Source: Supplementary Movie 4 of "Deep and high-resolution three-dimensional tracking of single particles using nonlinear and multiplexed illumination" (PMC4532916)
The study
The authors build a two-photon microscope (TSUNAMI) that locks four offset laser foci onto one fluorescent particle and follows it in 3D. They test it with beads, then with labelled EGF receptor (EGFR) complexes in A431 skin cancer cells, grown as monolayers or spheroids.

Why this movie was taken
It is the monolayer example. Cells were serum-starved for 24 h. The Methods describe surface EGFR labelled with biotinylated anti-EGFR antibody and 40 nm NeutrAvidin fluorescent beads; the caption calls the target a single labelled EGF molecule. The movie is a 3D rendering, not raw fluorescence: red surface, stained plasma membrane; blue surface, stained nucleus. The cell was imaged before tracking, so the surfaces do not report cell changes during tracking. The line is the particle's path, rainbow-coloured by time (dark blue is the start). The view goes from the whole cell to a close-up. Tracking lasted 460 s; playback is 20 times real speed. The cell is about 30 × 10 µm; no clock or scale bar is visible in the frames supplied.

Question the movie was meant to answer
How does one labelled receptor complex move over time, and where is it relative to the cell membrane and nucleus?

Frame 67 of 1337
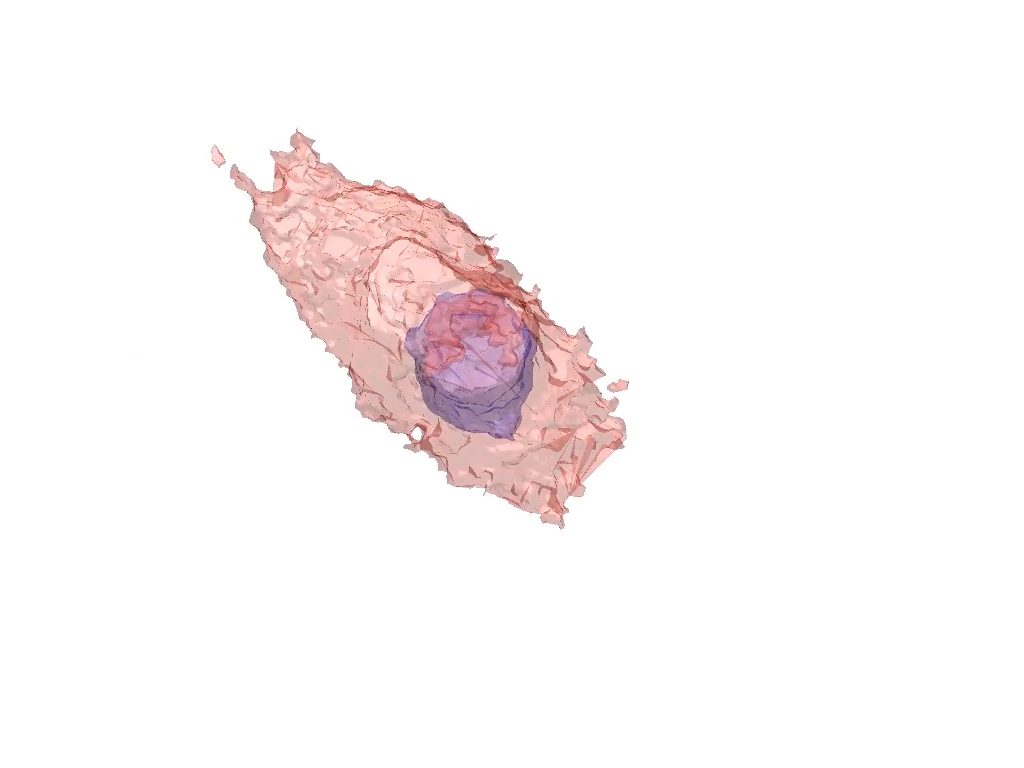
This A431 cell carries the epidermal growth factor receptor (EGFR) in its plasma membrane, where a receptor can diffuse, be held by cytoskeleton or clathrin-coated pits, or be taken up into endosomes. In other work, A431 cells are known to carry unusually many EGFRs. Ligand-bound receptors pair, phosphorylate one another and are often internalised, and motors then carry their endosomes along microtubules, often toward the nucleus, for recycling or degradation. Serum starvation should have lowered growth-factor signalling beforehand. The experiment asks which of these behaviours one labelled complex shows. If the label is the antibody and bead of the Methods rather than EGF, uptake need not mean normal ligand activation, and a 40 nm bead may slow or cross-link receptors.

The cell is spread and elongated, as expected of an adherent monolayer cell, with a compact nucleus set toward one end, about a quarter of the way along the long axis when seen from above. Its ragged margin and pointed ends probably reflect thin protrusions and adhesions, though surface reconstruction can roughen edges and detach fragments. The membrane and nuclear stains supply landmarks from before tracking, so this is a fixed map. No trajectory is visible yet, so the receptor's position, motion and possible internalisation remain open.

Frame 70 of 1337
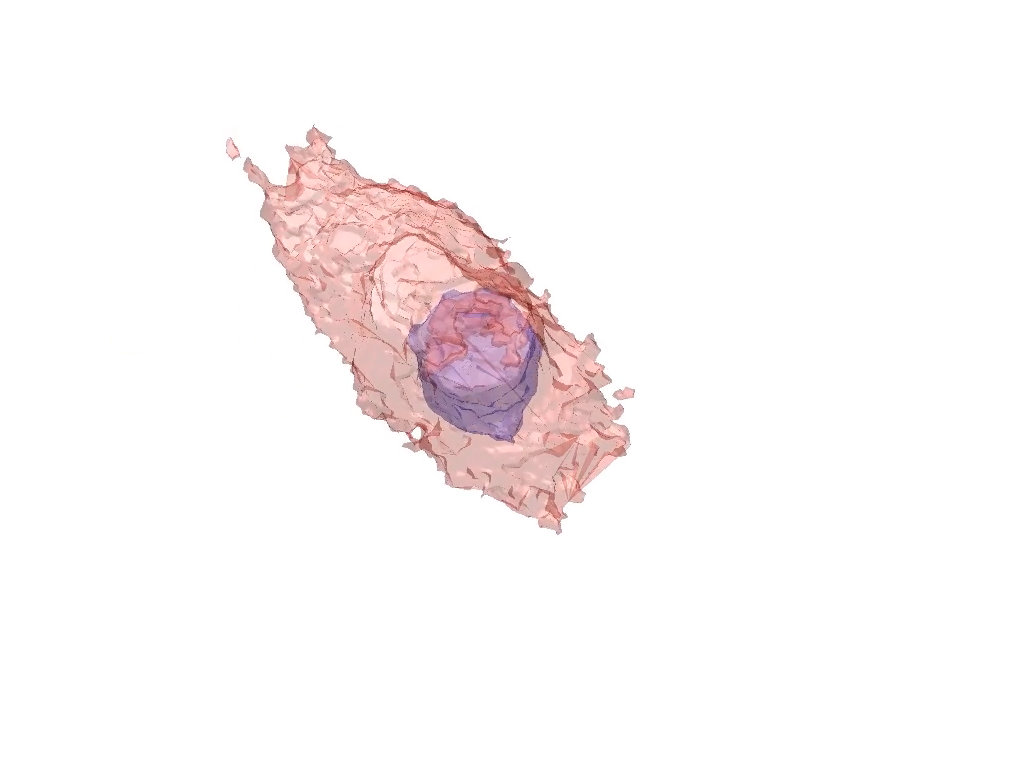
The cell shows no biological change here: its whole outline and nucleus turn together because the rendered view is rotating, so this is neither migration, spreading nor nuclear movement. The surfaces were recorded before tracking and could not show such a response anyway.

The turn does help with the cell's depth. The nucleus shifts slightly against the cell margin as the angle changes, as expected if the two lie at different heights. Its place toward one end of the cell holds through the turn, but an oblique view can still distort its exact distance from each margin. The rounded membrane contour beside the nucleus is probably where the plasma membrane bulges over the thick nuclear region, although incomplete surface reconstruction could also shape it. In such a cell, a receptor that seems to overlie the nucleus could be on the membrane above or below it, so depth is needed to judge uptake. No receptor path is visible yet.

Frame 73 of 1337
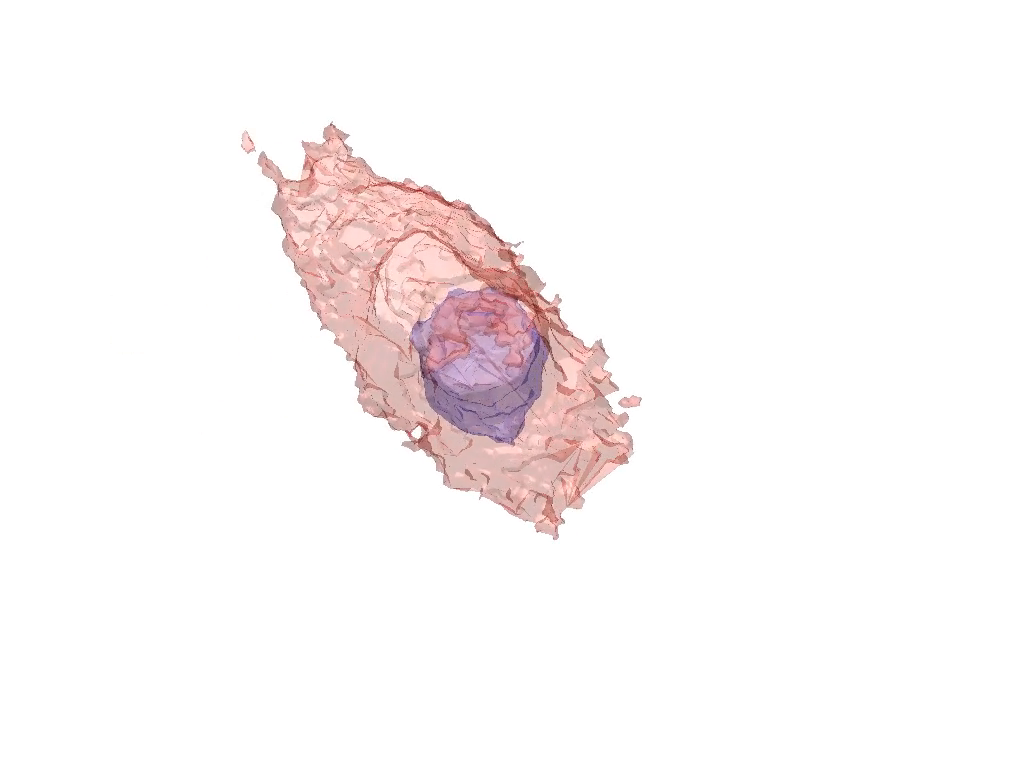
The cell again shows no biological change: its margin, nucleus and membrane contours keep their relationships while the rendered view turns slightly further. The long axis looks a little shorter only because it is foreshortened, not because the cell is contracting.

What the view does show is how closely membrane and nucleus approach each other. Patches of the membrane surface overlap one face of the nucleus, while its side wall looks deep, suggesting that the nucleus takes up much of the cell's thickness there. Probably only a thin layer of cortex and cytoplasm separates them, although imperfect segmentation of the two stains could exaggerate the contact. The area inside the rounded contour is paler, as if fewer membrane layers overlap, so my earlier reading of it as a bulge is uncertain; it could be the rim of a gap in the surface. Near such a gap, the map could not reliably separate surface EGFR from internalised EGFR. No receptor path is visible yet.

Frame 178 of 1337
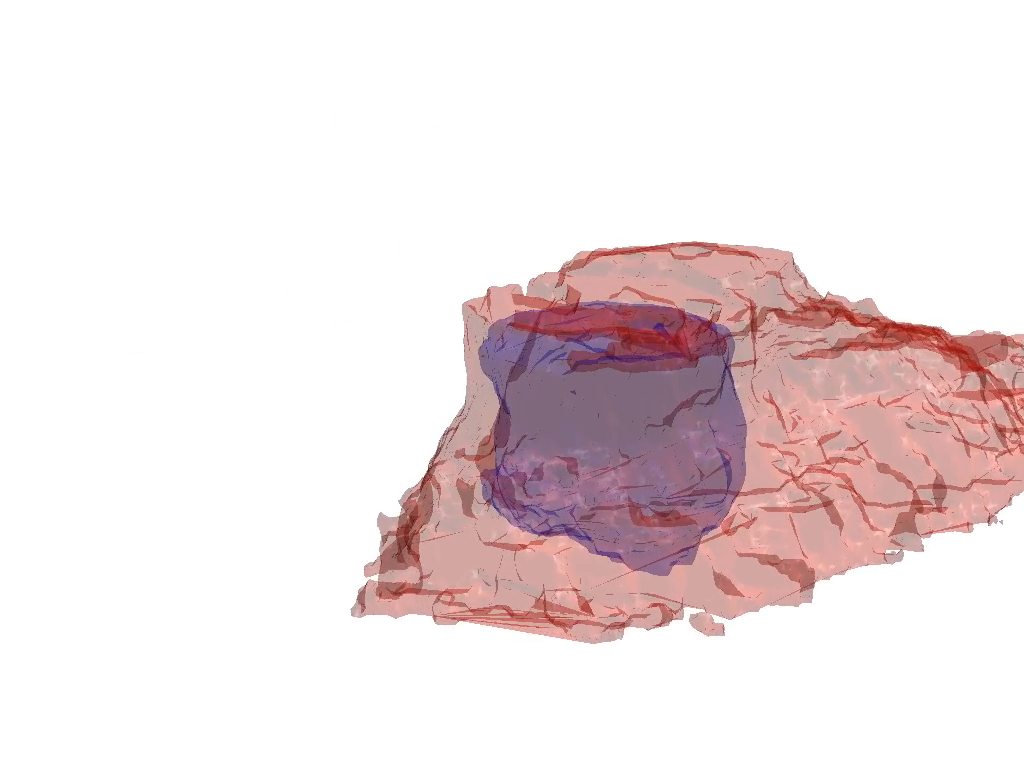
The cell's three-dimensional build becomes clear as the fixed map swings to a side-on view and enlarges; neither the cell nor its nucleus is growing or moving. The cell stands tallest around its nucleus and slopes down into a broad, thinner skirt with one long extension, as adherent epithelial cells commonly do where the nucleus props up the membrane. This supports my first reading of the rounded contour as part of a raised membrane region, though a gap in its top remains possible.

The nucleus spans much of the cell's height, leaving little room for cytoplasm above it and more toward the extension. Its strikingly flat top, with membrane patches lying across it, probably marks where the image stack or segmentation ended, so contact there is doubtful; axial blur may also exaggerate its height. EGFR on the sloping flank could therefore lie beside the nucleus while still at the surface. No receptor path is recognisable yet, so uptake cannot be judged.

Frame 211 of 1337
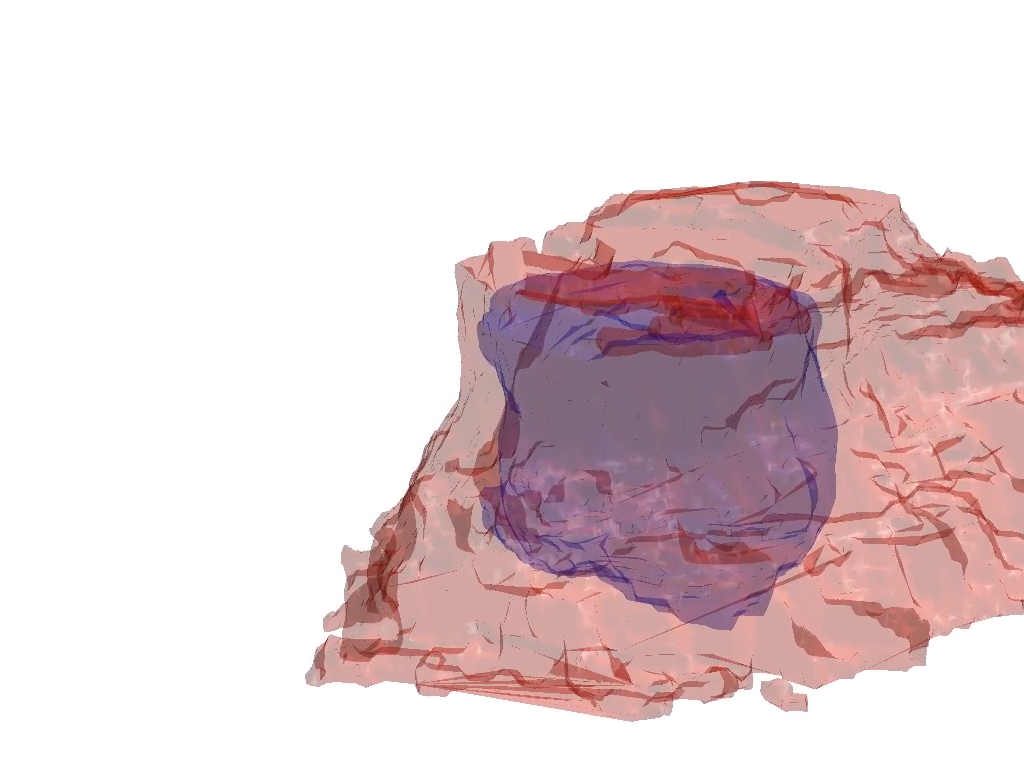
The cell and nucleus show no biological change: both enlarge by the same proportion, about a third, and the membrane creases keep their places beside the nucleus, so this is a closer view of the fixed map rather than swelling or spreading.

The closer view shows the plasma membrane of the sloping flank as creased and ridged rather than smooth. Some of this relief could be real ruffles or folds, which are common on A431 cells in other work, but surface reconstruction can make similar creases. On a folded membrane, a receptor diffusing along the surface would also change height, so vertical movement alone would not prove endocytosis. The creases seen across the nucleus lie on membrane in front of or behind it, because the surfaces are translucent, and do not mean membrane inside it. The close-up probably brings the perinuclear region into view for the tracking, but no receptor path is recognisable yet.

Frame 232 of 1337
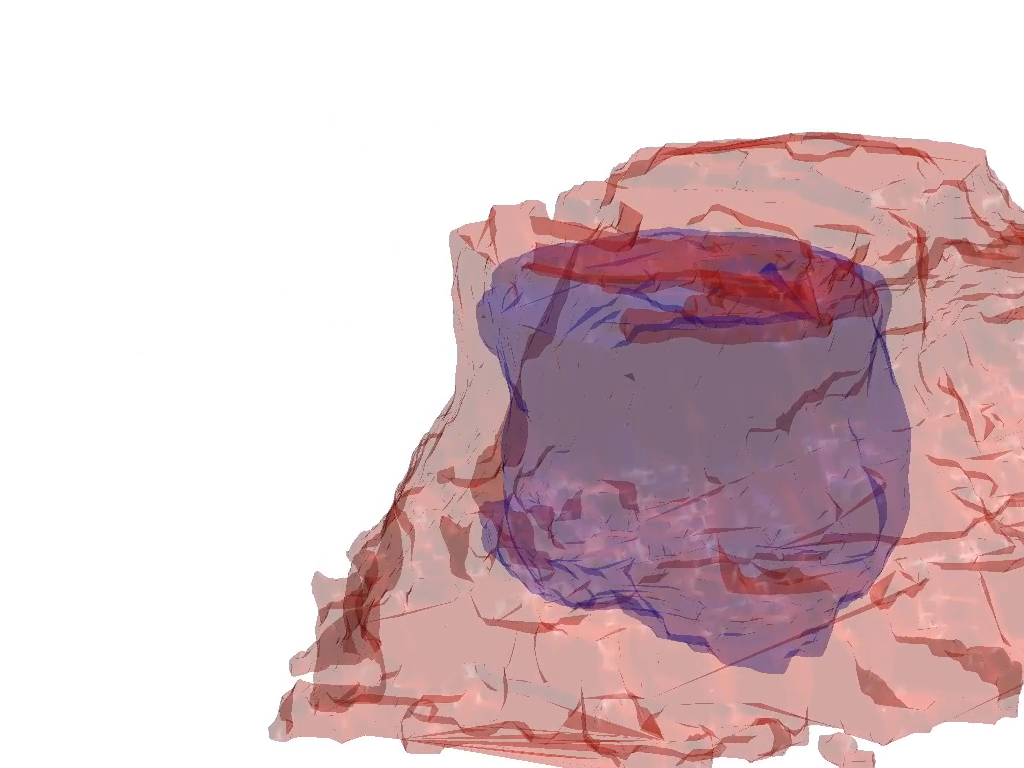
The cell and nucleus again show no biological change: both enlarge smoothly by about a fifth, and each membrane crease keeps its place against the nuclear edge, so the view is simply moving closer to the fixed map.

At this range, the space between nucleus and plasma membrane looks uneven. On the steep side away from the long extension, the membrane runs close to the upper nucleus, then flares outward below, leaving a wedge that is probably cytoplasm. An endosome carrying EGFR would have more room to travel in that wedge, or toward the extension, than beside the upper nucleus, where surface and perinuclear positions could lie too close to tell apart. This is a projected view, so these gaps are not true distances. No receptor path is recognisable yet, so diffusion, confinement and uptake remain untested.

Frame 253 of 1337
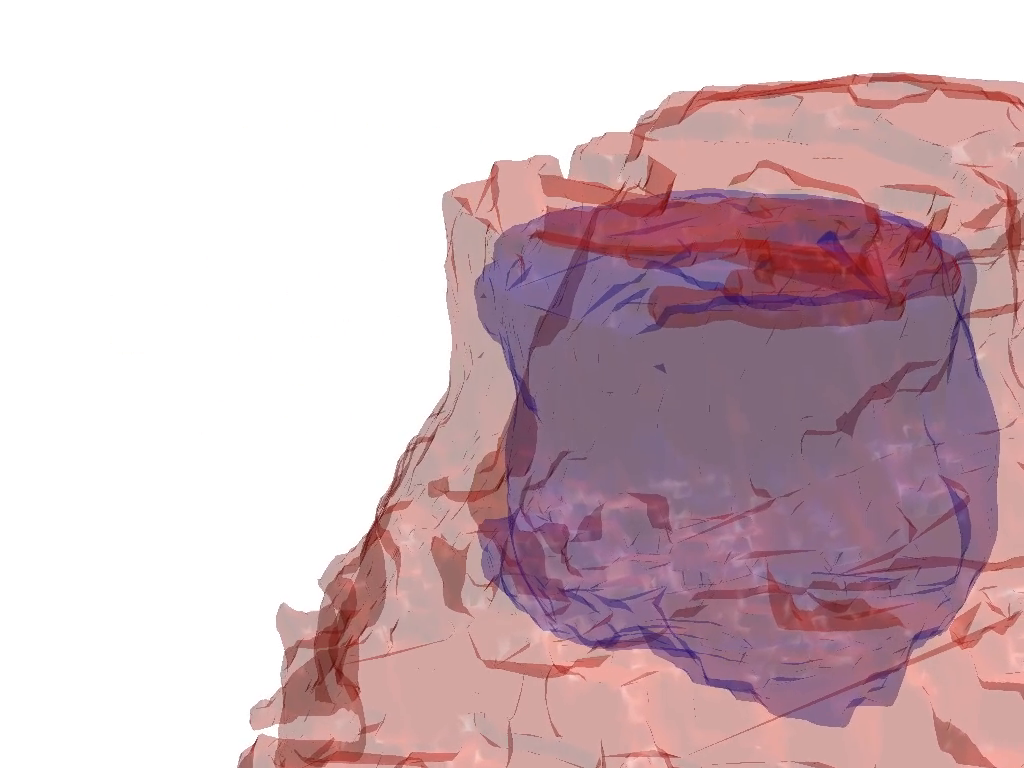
The cell and nucleus show no biological change: both enlarge by about another fifth at a steady rate, and the membrane folds keep their places over the nucleus, so the view is still closing in on the fixed map.

The nucleus now looks less regular than a simple drum. On the steep side of the cell it bulges near the top and narrows just below, while its lower end tapers unevenly to a blunt point. Irregular, indented nuclei are common in cancer cells, and in many cell types endosomes gather around the centrosome, often beside such a dent. Nothing here marks a centrosome, however, and segmentation of a dim or blurred nuclear stain could carve the same outline. The nuclear surface is therefore only an approximate landmark for judging whether an EGFR-carrying endosome is perinuclear. No receptor path is recognisable yet, so the complex's motion and location are still unknown.

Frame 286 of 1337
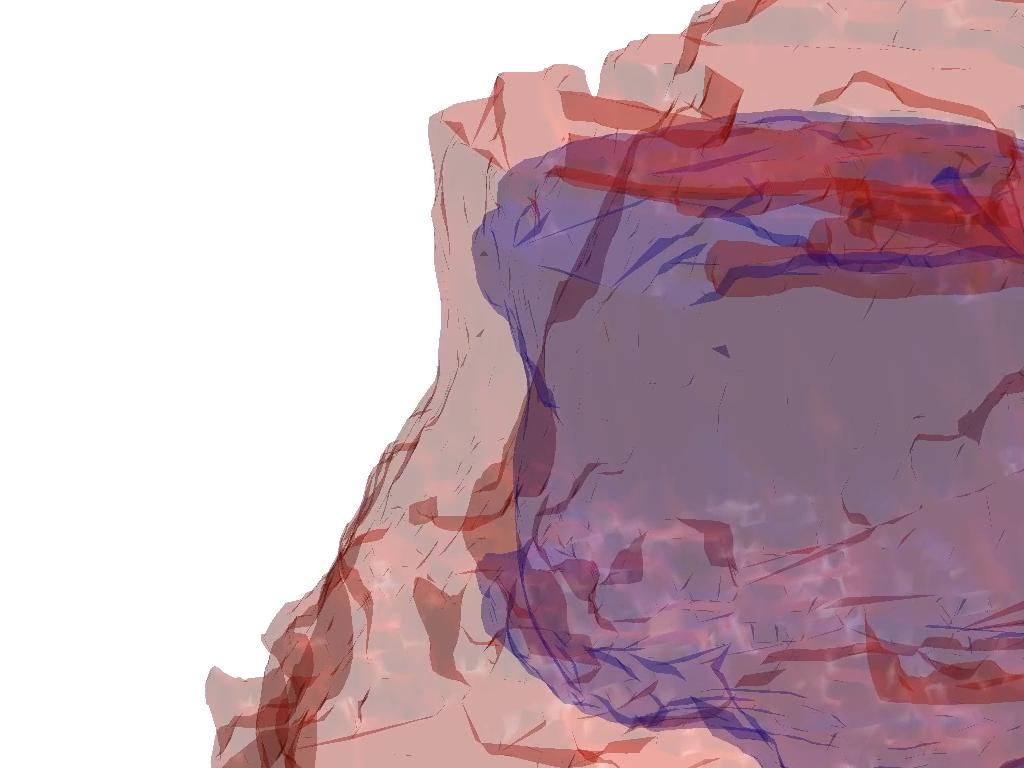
The cell and nucleus show no biological change: both enlarge by about a third, and the membrane folds keep their places on the nuclear outline.

What is new is where the view is heading. The strip between plasma membrane and nucleus on the steep flank stays almost still while everything else spreads away from it, near where the nucleus narrows and the wedge I described begins to widen. The tracked EGFR complex therefore probably lies close to here, although no path is recognisable yet and the choice of view is only indirect evidence.

If so, the site suits the question, because the cell's edge and the nucleus can be told apart here. A complex still on the membrane should follow the sloping surface. One carried inward by an endosome should leave that surface and enter the cytoplasm, perhaps in straight, motor-driven runs. Diffusion, confinement and uptake all remain untested.

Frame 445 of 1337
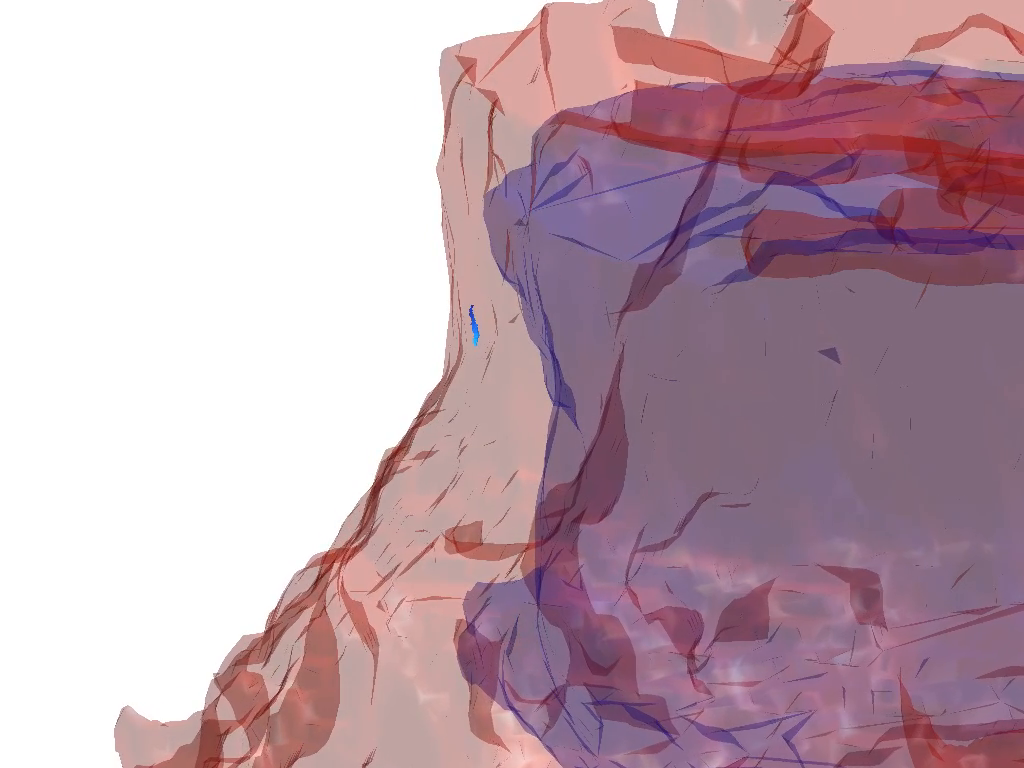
The labelled EGFR complex now appears, and it drifts slowly along the steep flank of the cell, staying nearer the plasma membrane than the nucleus. Its path begins as a speck in the strip I had suspected and lengthens down the flank, more slowly toward the end. It is still less than half as long as the gap between membrane and nucleus is wide, and shows no net approach to the nucleus.

A path running roughly parallel to the local cell edge fits a receptor still moving within the membrane, probably slowed by cytoskeletal barriers, crowding or the bead. Diffusion on a membrane sheet seen nearly edge-on would look like such a narrow line, so the shape alone does not show directed motion. A newly formed endosome just beneath the membrane could also do this. The path lies slightly inside the outline, but projection and mapping error allow either location. Long, fast, motor-driven runs have not appeared.

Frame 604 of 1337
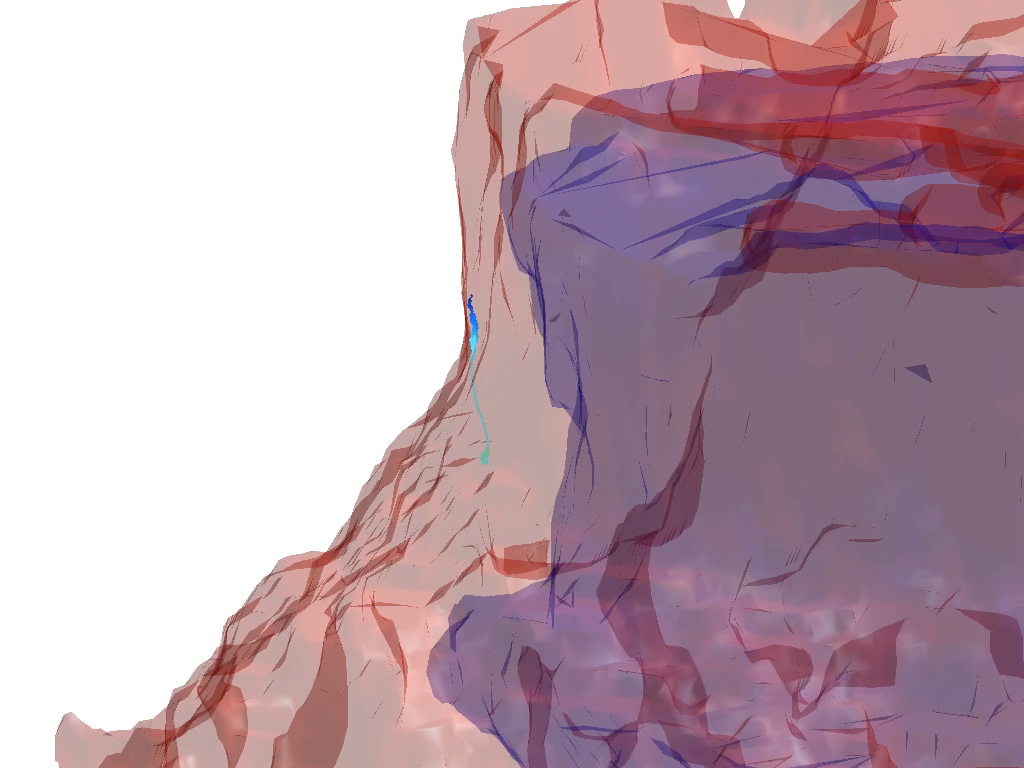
The EGFR complex switches from slow creep to a fast, directed run, which now favours transport inside the cell over diffusion in the membrane. It first edges a little further down the flank, adding about a third to its old path. Then, within only a few seconds, it travels about twice that path's length toward the cell base along a thin, nearly straight line, most of it in about 2 s, and halts. For the rest of the interval it only jitters around the new site. If the cell's 30 µm length sets the scale, the run is roughly 1 µm long and its main part averages about 0.4 µm/s.

This pause, run and pause is what an EGFR-carrying endosome would show if motors pulled it along a microtubule and it then detached or became tethered. Dynein or kinesin could be responsible, since microtubule polarity is unseen. In A549 cells, EGF-carrying vesicles lost almost all directed runs when microtubules were disrupted (PMC3447934). The run does not follow the flaring flank but enters the wedge I read as cytoplasm, ending nearer the nucleus than the outer edge in projection. My earlier lean toward membrane diffusion therefore weakens for this stage, though the complex could still lie on the cell's near or far surface, and the moment of uptake is not visible.

